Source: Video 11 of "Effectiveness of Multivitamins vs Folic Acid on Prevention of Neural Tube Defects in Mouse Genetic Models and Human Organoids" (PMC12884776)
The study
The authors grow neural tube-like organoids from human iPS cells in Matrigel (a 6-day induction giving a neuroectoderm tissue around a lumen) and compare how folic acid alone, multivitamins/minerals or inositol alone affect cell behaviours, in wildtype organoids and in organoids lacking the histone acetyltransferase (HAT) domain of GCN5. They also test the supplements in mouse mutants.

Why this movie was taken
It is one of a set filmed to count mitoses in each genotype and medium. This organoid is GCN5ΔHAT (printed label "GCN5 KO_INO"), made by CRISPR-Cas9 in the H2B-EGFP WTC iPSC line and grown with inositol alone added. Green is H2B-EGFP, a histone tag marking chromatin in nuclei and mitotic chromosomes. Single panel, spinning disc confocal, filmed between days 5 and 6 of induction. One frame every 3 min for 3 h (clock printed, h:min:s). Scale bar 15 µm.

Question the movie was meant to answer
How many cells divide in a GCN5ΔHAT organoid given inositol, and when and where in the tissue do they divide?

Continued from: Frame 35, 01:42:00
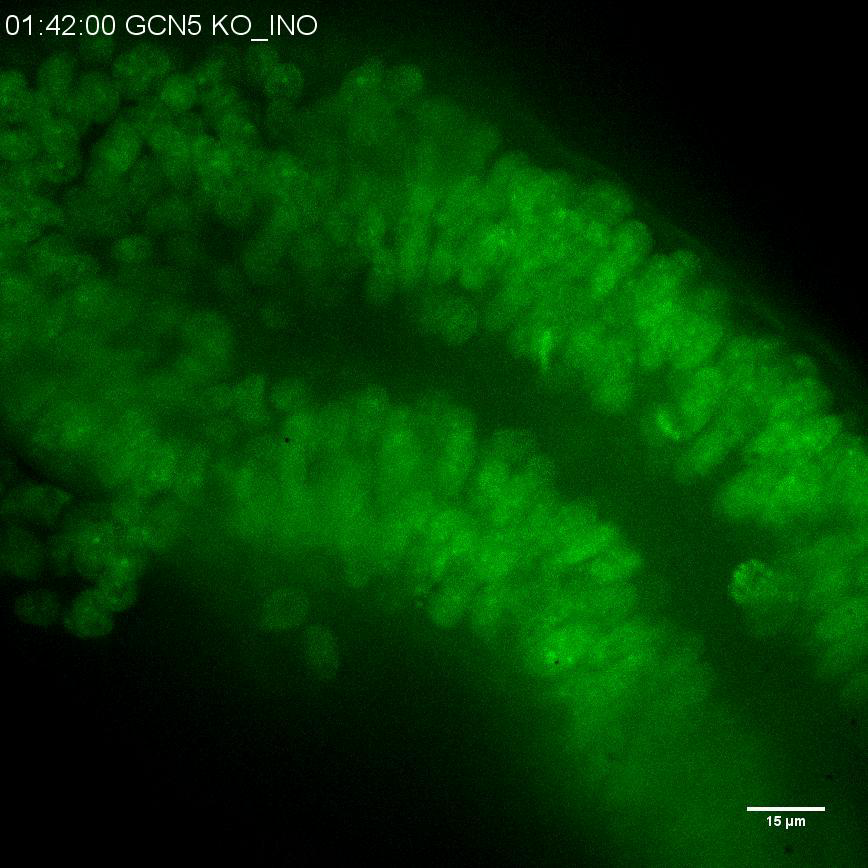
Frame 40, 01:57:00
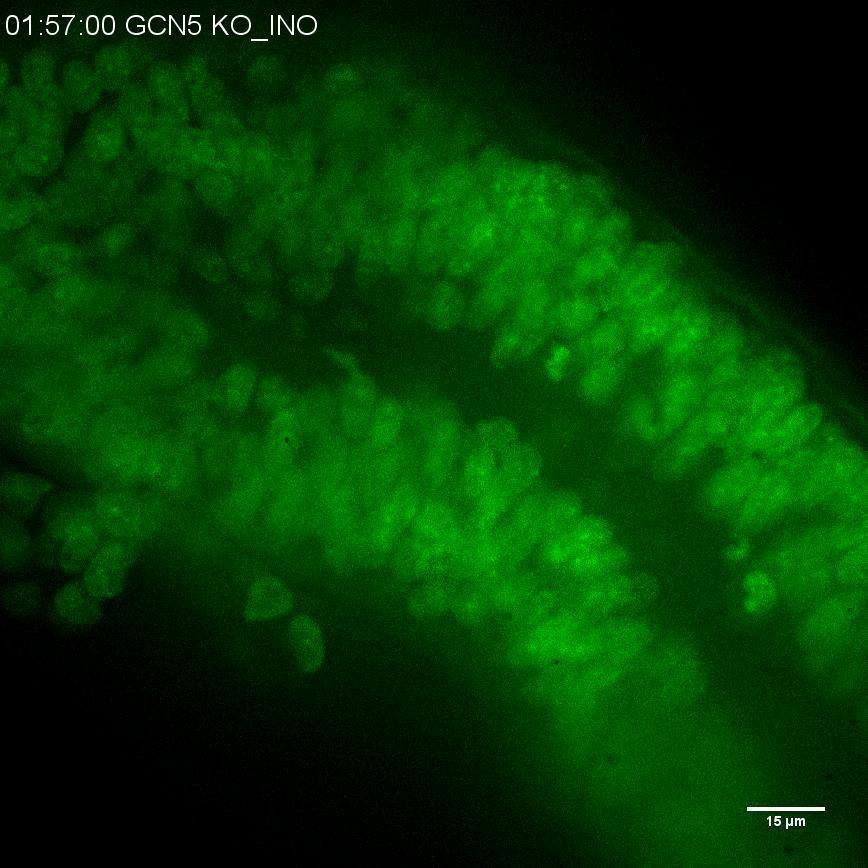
Two more progenitors appear to have segregated their chromosomes, again at the lumenal surface of the same wall. The steep plate seen until 1:42 blurs at 1:45, and by 1:48 two parallel bars about 11 µm apart flank its former position, confirming anaphase along a planar spindle. One daughter's bar then thickens and becomes blocky by 1:57, consistent with telophase, while its sister fades, probably by leaving focus.

Farther along, the ring-like mass gives way at 1:45 to an arc and a bright ring about 8 µm apart, on either side of its former position, and these become two compact masses 10–11 µm apart by 1:48. This symmetrical parting is probably a fifth separation, roughly planar, and the larger mass rounds into a bean shape like earlier reforming nuclei. The masses look unequal, perhaps because one set is tilted, so nuclear fragmentation is not fully excluded. I would revise the earlier prometaphase call to a tilted metaphase plate, since separation followed so soon.

The curved bar faded without a visible partner and stays uncounted. A slender profile at the opposite wall's lumenal edge could be a plate or debris. The tally is four clear separations plus one probable.

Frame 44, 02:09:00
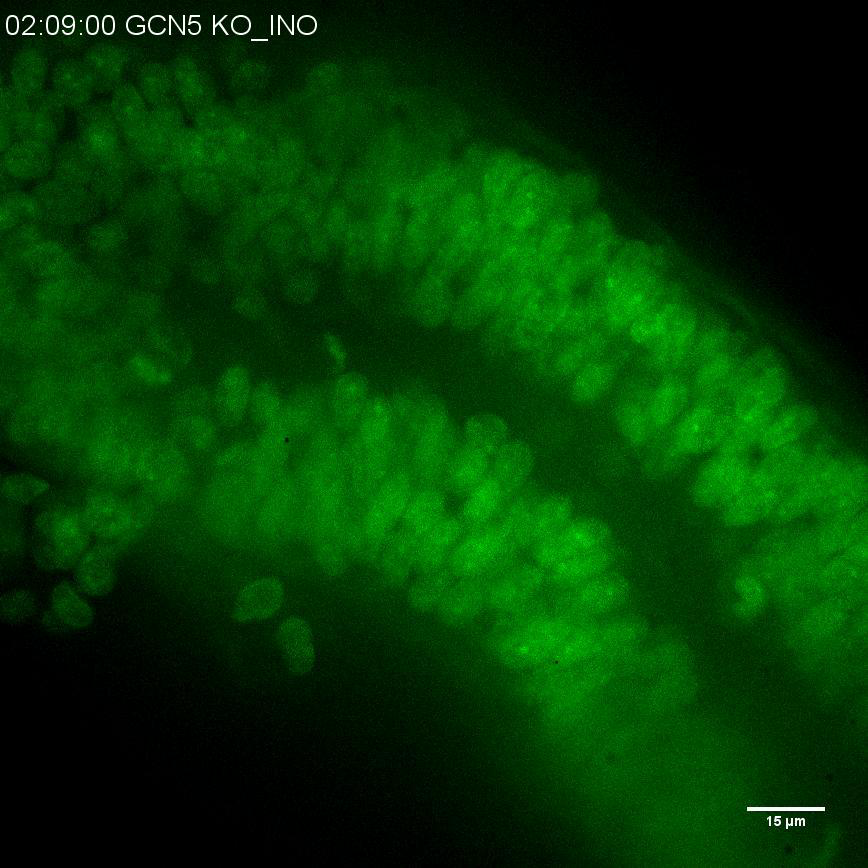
The fourth and fifth divisions are probably passing from telophase into early G1, as chromatin decondenses and envelopes reform. The fourth's visible daughter turns from a bright block into a dim body by 2:00, 12 min after separation, and is lost among interphase nuclei by 2:03; drift out of focus probably contributes. The fifth's larger mass stays lumenal and dims into a hooked, hollow form by 2:09 without breaking into dense balls. That favours a reforming nucleus over fragmentation, but its smaller partner vanishes by 2:03, so this division remains probable.

At the opposite wall, the slender profile swings from oblique to steep against the lumenal surface by 2:03 and stays unsplit, about 7 µm long. It may be a rotating metaphase plate in a cell bulging into the lumen, though loose debris could also turn this way. Near that end of the lumen, a compact bar emerges at 2:06–2:09, another possible mitosis.

The tally remains four clear separations plus one probable.

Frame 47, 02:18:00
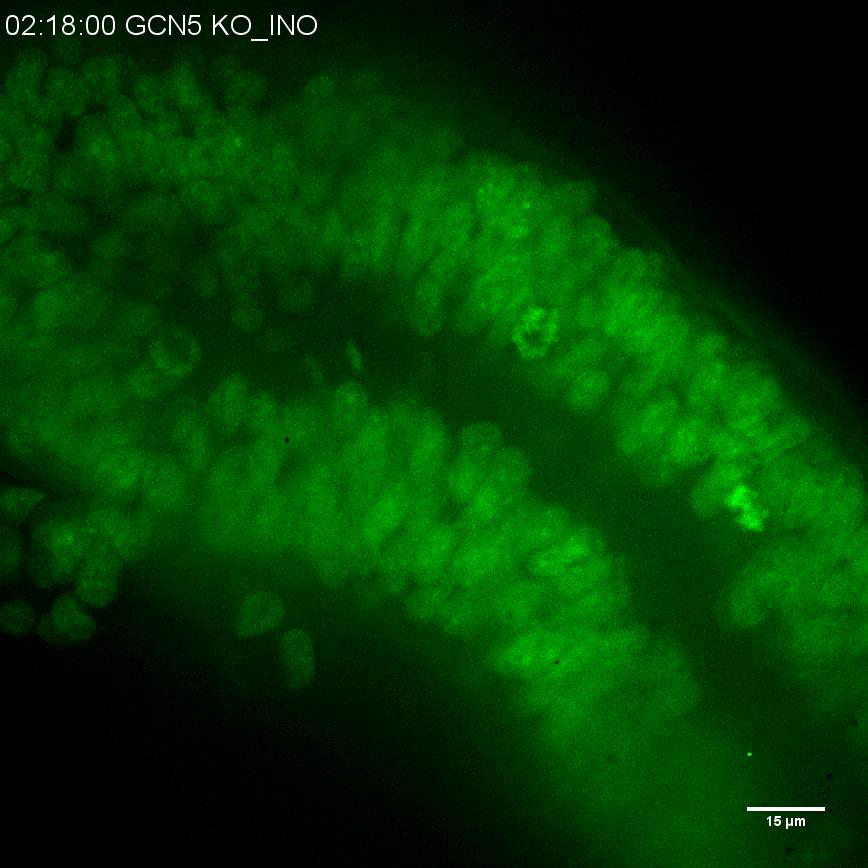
The slender profile at the opposite wall was a metaphase plate: it stays single to 2:15, then by 2:18 two thin parallel bars lie about 8 µm apart on either side of its former position. This fits anaphase along a roughly planar spindle, probably in a progenitor bulging into the lumen, and argues against debris. It also shows that division is not confined to the wall that produced the earlier separations.

In that earlier wall, two more progenitors enter mitosis near the lumen. One nucleus breaks into threads and granules at 2:12 and forms a hollow chromosome ring by 2:18, consistent with prometaphase. The other keeps a broad outline at 2:12, is ragged clumps by 2:15 and an uneven bar by 2:18, so its congression is probably under way.

The bar near the lumen's end is replaced by a speckled ring from 2:12, perhaps a plate turning face-on or another prometaphase cell. The tally is five clear separations plus one probable.

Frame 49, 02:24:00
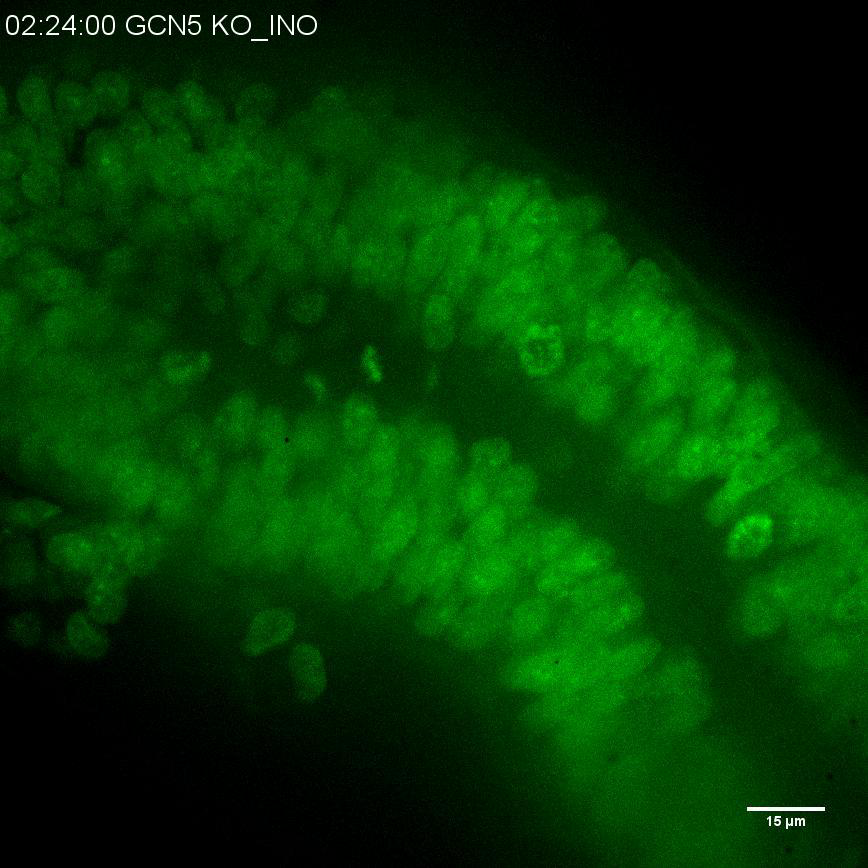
The progenitor at the opposite wall has carried its sister chromatids through late anaphase. The two bars move from about 8 to 12 µm apart by 2:21, then hold that spacing while becoming shorter and more irregular by 2:24. The fast separation followed by a plateau resembles the third division and suggests telophase is beginning.

Three other cells remain unseparated. In the wall with most divisions, one keeps its chromosomes in a hollow ring, with a few bright clumps inside by 2:24, probably a prometaphase ring around the forming spindle. Its neighbour changes from an uneven bar to a block, then to an oval with a dark centre, probably because its plate is tilting face-on, though incomplete congression is possible. Near the lumen's end, the speckled ring becomes a curved, ragged bar by 2:24, supporting mitosis through alignment or rotation.

A faint slender profile at the lumenal edge is too weak to count. The tally stays at five clear separations plus one probable.

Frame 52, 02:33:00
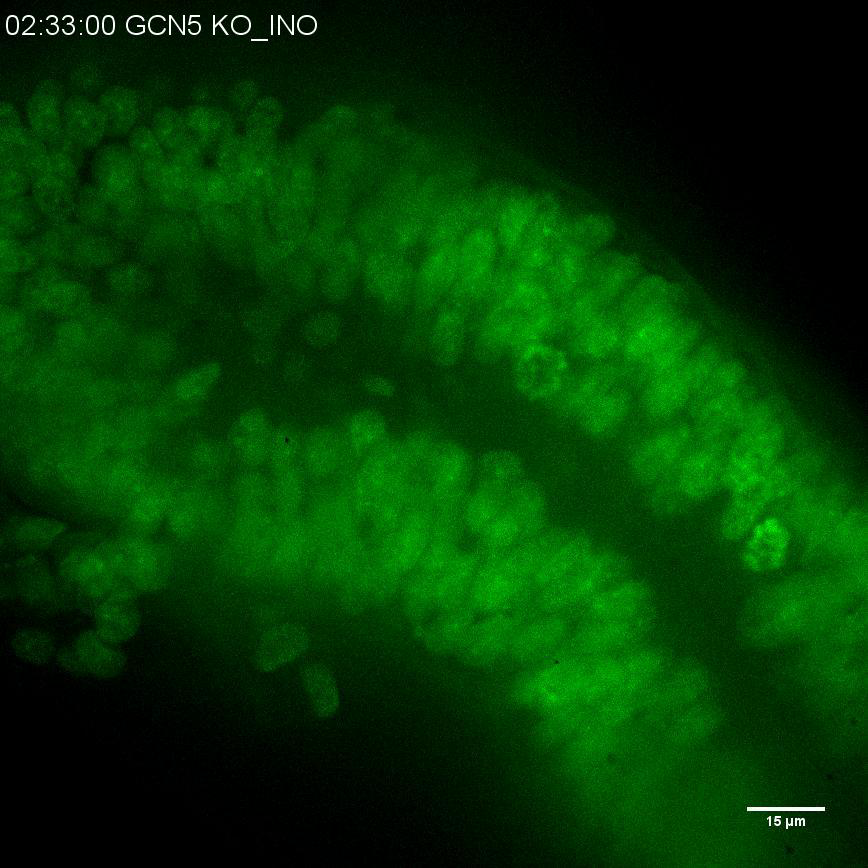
Two progenitors in the wall with most divisions remain in mitosis at the lumenal edge, their sister chromatids still together. One has kept its chromosomes in a knobbly ring, now about 9 µm across, for 15 min; the third division's ring lasted only about 6 min before forming a bar. Its neighbour also stays open, as an oval ring with bright strands inside. Both are probably prometaphase rosettes or metaphase plates seen face-on. In the face-on case the spindle would point along the viewing axis, still within the epithelial plane, and anaphase could leave the focal plane uncounted. Slow congression is the alternative; at about 18–21 min from visible condensation, neither is clearly delayed.

The opposite wall's division is probably leaving telophase: one daughter dims into a small smooth oval by 2:33, while its sister fades from 2:27, probably out of focus.

The ragged bar near the lumen's end thickens into a dense, elongated profile by 2:33 without dimming or separating. That cell is probably still in mitosis, with a broad or tilted plate. The faint slender profile sharpens at 2:30, then disappears. The tally remains five clear separations plus one probable.

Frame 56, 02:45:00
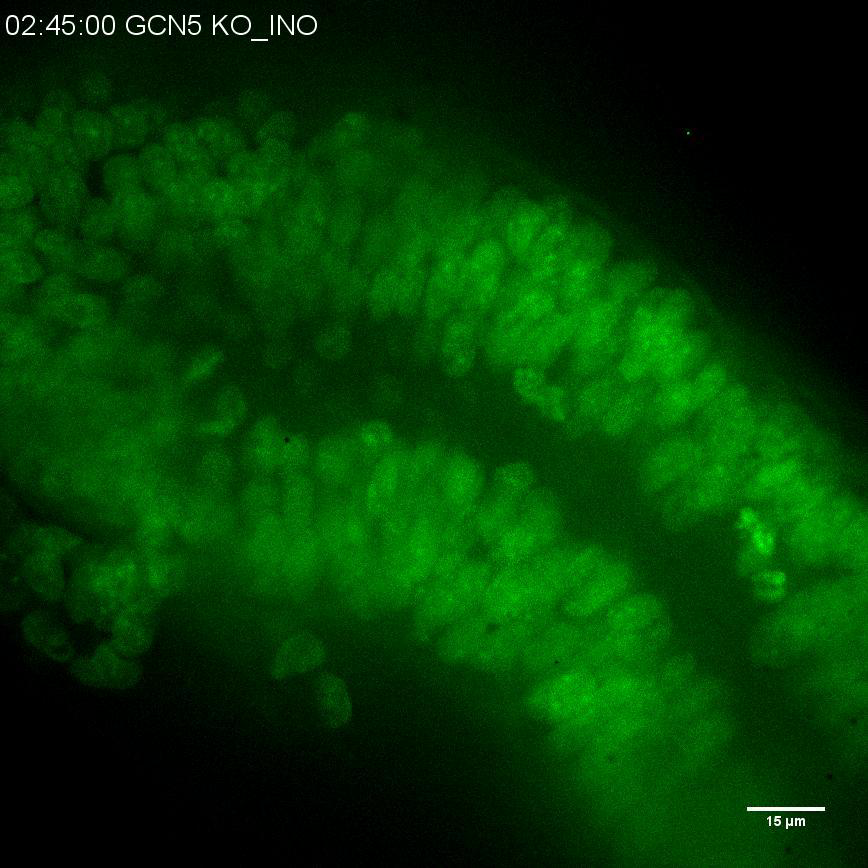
Three progenitors separated their sister chromatids almost together, by 2:36–2:39, all at the lumen. In the busiest wall, the knobbly ring divides into two small hollow masses about 8 µm apart along the surface. They separate no further, probably because this spindle is tilted along the viewing axis, which supports a partly face-on plate. Visible threads to anaphase took about 27 min, so the long-lived ring was not a marked arrest.

Its neighbour probably separated too, leaving a bright U-shaped set and a dimmer partner about 6 µm away. A speckled nucleus beside it at 2:36 had become ragged clumps by 2:39 and an uneven bar by 2:45, so it is a separate new mitosis nearing metaphase.

Near the lumen's end, the dense profile opens at 2:36 into two parallel arcs about 7 µm apart, still touching at their ends, and by 2:39 it is two bars about 12 µm apart. This is probably early anaphase caught one frame before full separation, again along the lumenal surface.

The tally is seven clear separations plus two probable.

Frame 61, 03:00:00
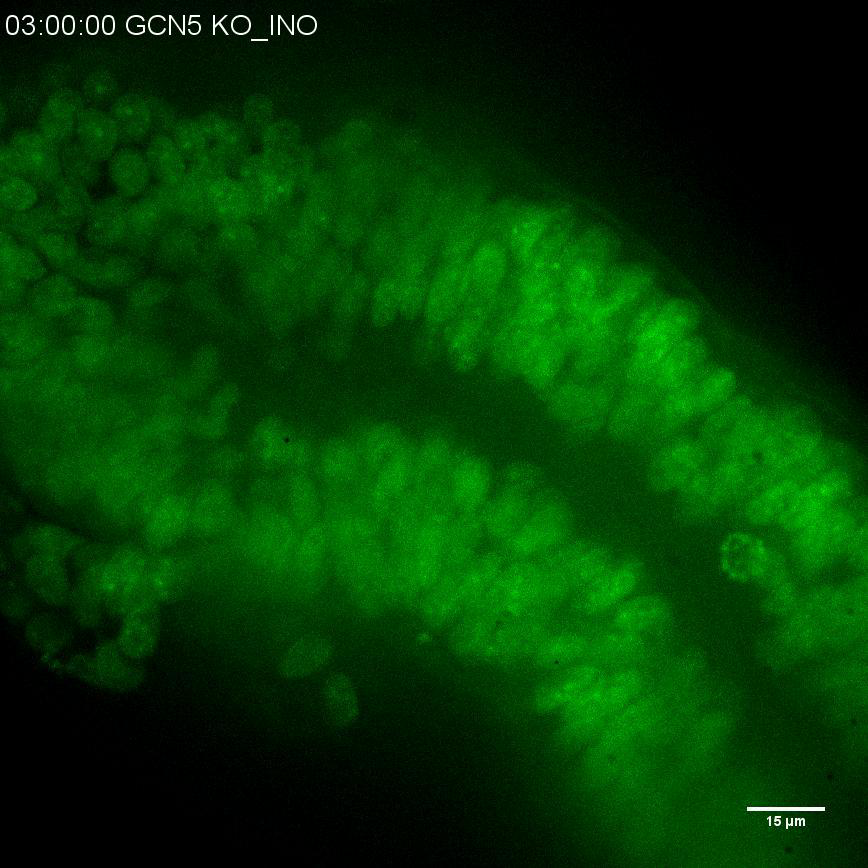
The newest mitotic progenitor is still unseparated at the end of the movie. Its chromosomes hold an uneven bar to 2:51, then open by 2:54 into a beaded ring about 9 µm across that lasts to 3:00. A bar becoming a ring is the reverse of the usual prometaphase sequence, so its plate has probably turned face-on, with chromosomes around a spindle seen end-on. Another cell entering focus is possible. About 21 min after visible clumping, this is not clearly delayed.

The three recent divisions are probably in telophase or early G1. The knobbly-ring pair softens into a pale curved profile by 2:51 and merges with the wall, while the U-shaped set compacts and then dims without a clear partner. Decondensation and focus drift probably both contribute.

The final tally is seven clear separations and two probable, spread over 3 h with a late cluster, all lumenal and mostly in one wall. Without GCN5 HAT activity, these progenitors still complete apical chromatid separation, but judging rate or an inositol effect needs the comparison organoids.

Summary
This GCN5ΔHAT organoid is a pseudostratified neuroepithelium whose progenitors probably span from lumen to Matrigel. In mouse neuroepithelium, nuclei return to the apical surface in G2, before mitosis (PMC11659106). Here every cell seen separating chromatids did so beside the lumen. H2B-EGFP does not show cytokinesis or the full nuclear return, but in three cells condensing chromatin moved a last 2–3 µm closer to the lumen, probably as they rounded.

The first two progenitors, neighbours, separated their chromatids at 18–21 and 33 min. A third went from threads at 51 min, through a ring, to a plate at 1:12 and anaphase by 1:15. A clear and a probable separation followed by 1:45–1:48. A progenitor at the opposite wall divided by 2:18, and three more cells, one only probable, separated by 2:36–2:39. One cell was still in mitosis at 3:00.

Three progenitors took about 24–30 min from visible condensation to anaphase, probably the time needed for chromosome alignment and checkpoint release. Most separations ran along the lumenal surface. Daughter chromatin then dimmed and often rounded, consistent with decondensation, although focus drift also contributed.

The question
The movie answers this partly. I count seven clear and two probable chromatid separations in 3 h, plus one unfinished mitosis. They came at about 21 and 33 min, 1:15, 1:45–1:48 (one clear, one probable), 2:18, and 2:36–2:39 (two clear, one probable). All were lumenal: five clear and both probable in one wall, one at the opposite wall and one near the lumen's end. Frames at 36 min and 2:18 show separated sets; 3:00 shows the unfinished ring.

A single plane with drifting focus misses divisions, at least three candidates stayed unresolved, and sharper focus may favour one wall. Mitotic figures also lie mainly beside the lumen in the companion movies of a wildtype organoid given inositol and a GCN5ΔHAT organoid in control medium, so apical division is not special to this condition. One plane per organoid cannot show an effect of genotype or inositol on rate; that needs counts from replicate organoids.

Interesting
1. Mitoses may be grouped. Neighbours separated 12 min apart early on, and three cells did so by 2:36–2:39. The GCN5ΔHAT organoid in control medium also shows a crowd of mitotic figures around 2:00–2:24. Shared lineage or local signals could align cell cycles, but chance or focus could too, and in mouse telencephalon apical mitoses were randomly placed across the surface (PMC11659106). Confidence is low. Volumetric lineage tracking compared with randomised division times would test this.

2. Division was mostly planar, with both chromatin sets staying apical. This could reflect expansion of the progenitor pool and suggests spindle orientation does not require GCN5 HAT activity. Confidence is moderate for orientation, low for fate. Label spindles and apical junctions, measure angles in 3D against wildtype, and follow daughters with SOX2 and neuronal markers.

3. Small round nuclei, plentiful in the lumen at 0:00 and 36 min, are scarce by 1:27, return in small numbers at about 2:06–2:45 and are almost absent at 3:00. The partial return, while the tissue drifts about 6 µm back and forth, favours a plane moving past shed cells or wall bulges over simple lysis, though some cells may also be lost. Confidence is low. Full z-stacks with a caspase reporter and a membrane label would decide.

